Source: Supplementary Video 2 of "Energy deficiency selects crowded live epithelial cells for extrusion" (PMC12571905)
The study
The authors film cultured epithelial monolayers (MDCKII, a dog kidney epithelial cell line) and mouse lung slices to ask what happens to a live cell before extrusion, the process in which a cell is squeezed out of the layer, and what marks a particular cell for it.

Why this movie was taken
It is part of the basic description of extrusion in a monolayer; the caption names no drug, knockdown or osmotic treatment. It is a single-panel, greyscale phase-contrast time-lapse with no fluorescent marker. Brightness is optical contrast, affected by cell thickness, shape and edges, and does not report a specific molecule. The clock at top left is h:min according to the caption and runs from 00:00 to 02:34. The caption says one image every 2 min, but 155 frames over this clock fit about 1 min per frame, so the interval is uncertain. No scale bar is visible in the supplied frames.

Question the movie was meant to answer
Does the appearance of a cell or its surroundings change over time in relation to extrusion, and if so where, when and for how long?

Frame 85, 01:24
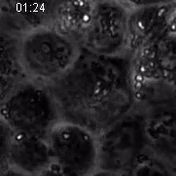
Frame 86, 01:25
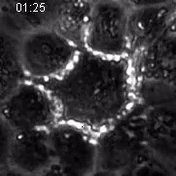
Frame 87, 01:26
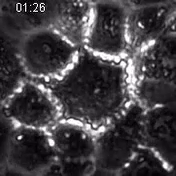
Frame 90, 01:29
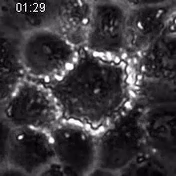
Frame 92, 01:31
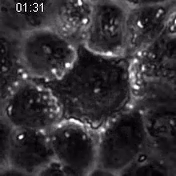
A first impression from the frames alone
Border opening spreads beyond the central cell within about a minute, then retreats from the outside inward. Seen: at 01:25 the bright segments run only a short way between neighbours. By 01:26 they extend along the upper borders and almost ring the lower-left neighbour. By 01:28 to 01:29 the outermost stretches fade while the central cell's own borders stay open. Inference: this suits a pressure or fluid pulse from a source, filling connected lateral spaces and draining first where gaps are narrowest. A fast calcium or ATP signal that makes neighbours shrink briefly could look the same. Either way the event is shared by several cells.

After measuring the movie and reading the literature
Borders brighten outward, then fade back toward the cell
In one filmed kidney-layer cell, about 40 minutes before it is squeezed out, a bright flash at its edges reaches the borders between its neighbours within a minute or two and then fades from the outside in.

Two things limit this account. The pattern is in 2 of 8 events looked at, and the tests that would give its cause (tracer in the lateral spaces, neighbour volumes, a neighbour calcium or voltage signal, second-scale frames) cannot be run on these files.

Before this MDCK cell is squeezed out at about 02:05, its borders flash bright at 01:25. The question was whether the flash stays with the doomed cell. In this event it does not. Frame 86 is an abrupt start after quiet frames. In it, 39% of pixels within 8 px of the cell have brightened but only 0.5% at 32-45 px; one frame later the latter is 12.5%, and the farthest zone peaks at 8.4% in frame 88. Distant borders lose half their signal by frame 89-90, near borders around 92. The order survives in unsaturated pixels of matched brightness, so halo or clipping does not explain it.

It is not a simple front. The time of peak does not depend on distance (rho 0.02), and a far segment lights without an obvious connection and fades first. Neighbour interiors brighten too.

The paper shows that extruding cells lose volume. My preferred inference is that this shrinkage sends fluid or a mechanical release into connected lateral spaces. Neighbours shrinking in response to a signal is a strong rival. The authors saw no calcium wave before extrusion, but their displayed trace is of the extruding cell. My attempt to measure neighbour motion failed.

Four hypertonic events form rings without a clear spread and retreat; in two of them more distant pixels also rose, in a crowded and drifting area, so those are ambiguous. Two cells in the depolarization movie, judged by eye, show no spread. The apoptotic movie has bright segments between neighbours without a ring, so such segments can occur without this event. Figure 1a, another untreated cell, shows own borders at 58 min, neighbours ringed at 67 min and own borders alone at 96 min.

The source thus prints the pattern without describing it in the passages read. Figure 1e is this cell, and its thresholded area counts stretches between neighbours, so in this cell lightning area may overstate one cell's shrinkage. Referees doubted it as a volume proxy, and the authors conceded other causes. Figure 2 and Extended Data 3-5 were not opened. Literature searches found no description but were poorly targeted; absence is weak evidence.

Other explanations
1. Neighbours briefly shrink or contract in response to a signal (ATP, calcium, ions or voltage through gap junctions): about 35%. For: disconnected far segment, shared peak time, one neighbour ringed almost all round, neighbour interiors change. Against: the paper saw no Ca2+ spikes or waves before extrusion at 1 s imaging, though its displayed trace is for the extruding cell; some far pixels still switch on in f88, slow for a fast wave, but shrinkage could lag. 2. A regional shrinkage or disturbance in which the central cell is merely most affected: about 15%. For: start within one frame, shared peak time. Against: centred and graded, with no drift or refocus just before it. 3. Optical halo or saturation: under 5%. Signal follows distant cell borders and survives amplitude-matched unsaturated pixels.

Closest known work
PMC12571905 (source; the only paper opened, relevant passages read): same movie and cell; reports lightning as shrinkage of the extruding cell and prints neighbour-border brightening in Fig. 1a unremarked. What is left as new is the measured order (centre-out onset, outside-in loss) in one event, and the point that neighbours' borders take part. PMC12485884 (abstract only, not opened): calcium passing between neighbours via connexin 43 after hypotonic, not hypertonic, stress in HEK293T; no border opening. PMC6148251 (abstract only): MDCK II junction integrity and mechanics; no extrusion pulse. Work on calcium waves around extruding cells and on pressure-driven junction cracks is recalled from memory; my searches did not retrieve it, so it is an untested lead and could lower the novelty.

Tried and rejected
Halo or saturation cause: rejected with unsaturated, amplitude-matched pixels. Neighbour shrinkage or motion by patch correlation: failed, with jumps up to 17 px caused by brightness changes, so it tests nothing. Hypertonic distance profiles: near rings were detected (up to 67% in event A, 0-8 px), but in events C and D the 26-40 px shell also rose (0.8 -> 16.4% and 0.7 -> 17.0%) and did not clearly fall again within the window; the difference images show these cells beside an already extruding cell and other rings, with drift, so I count them as no clear spread, not as proof of absence. Draining first 'where gaps are narrowest' is untestable: width is not resolved.

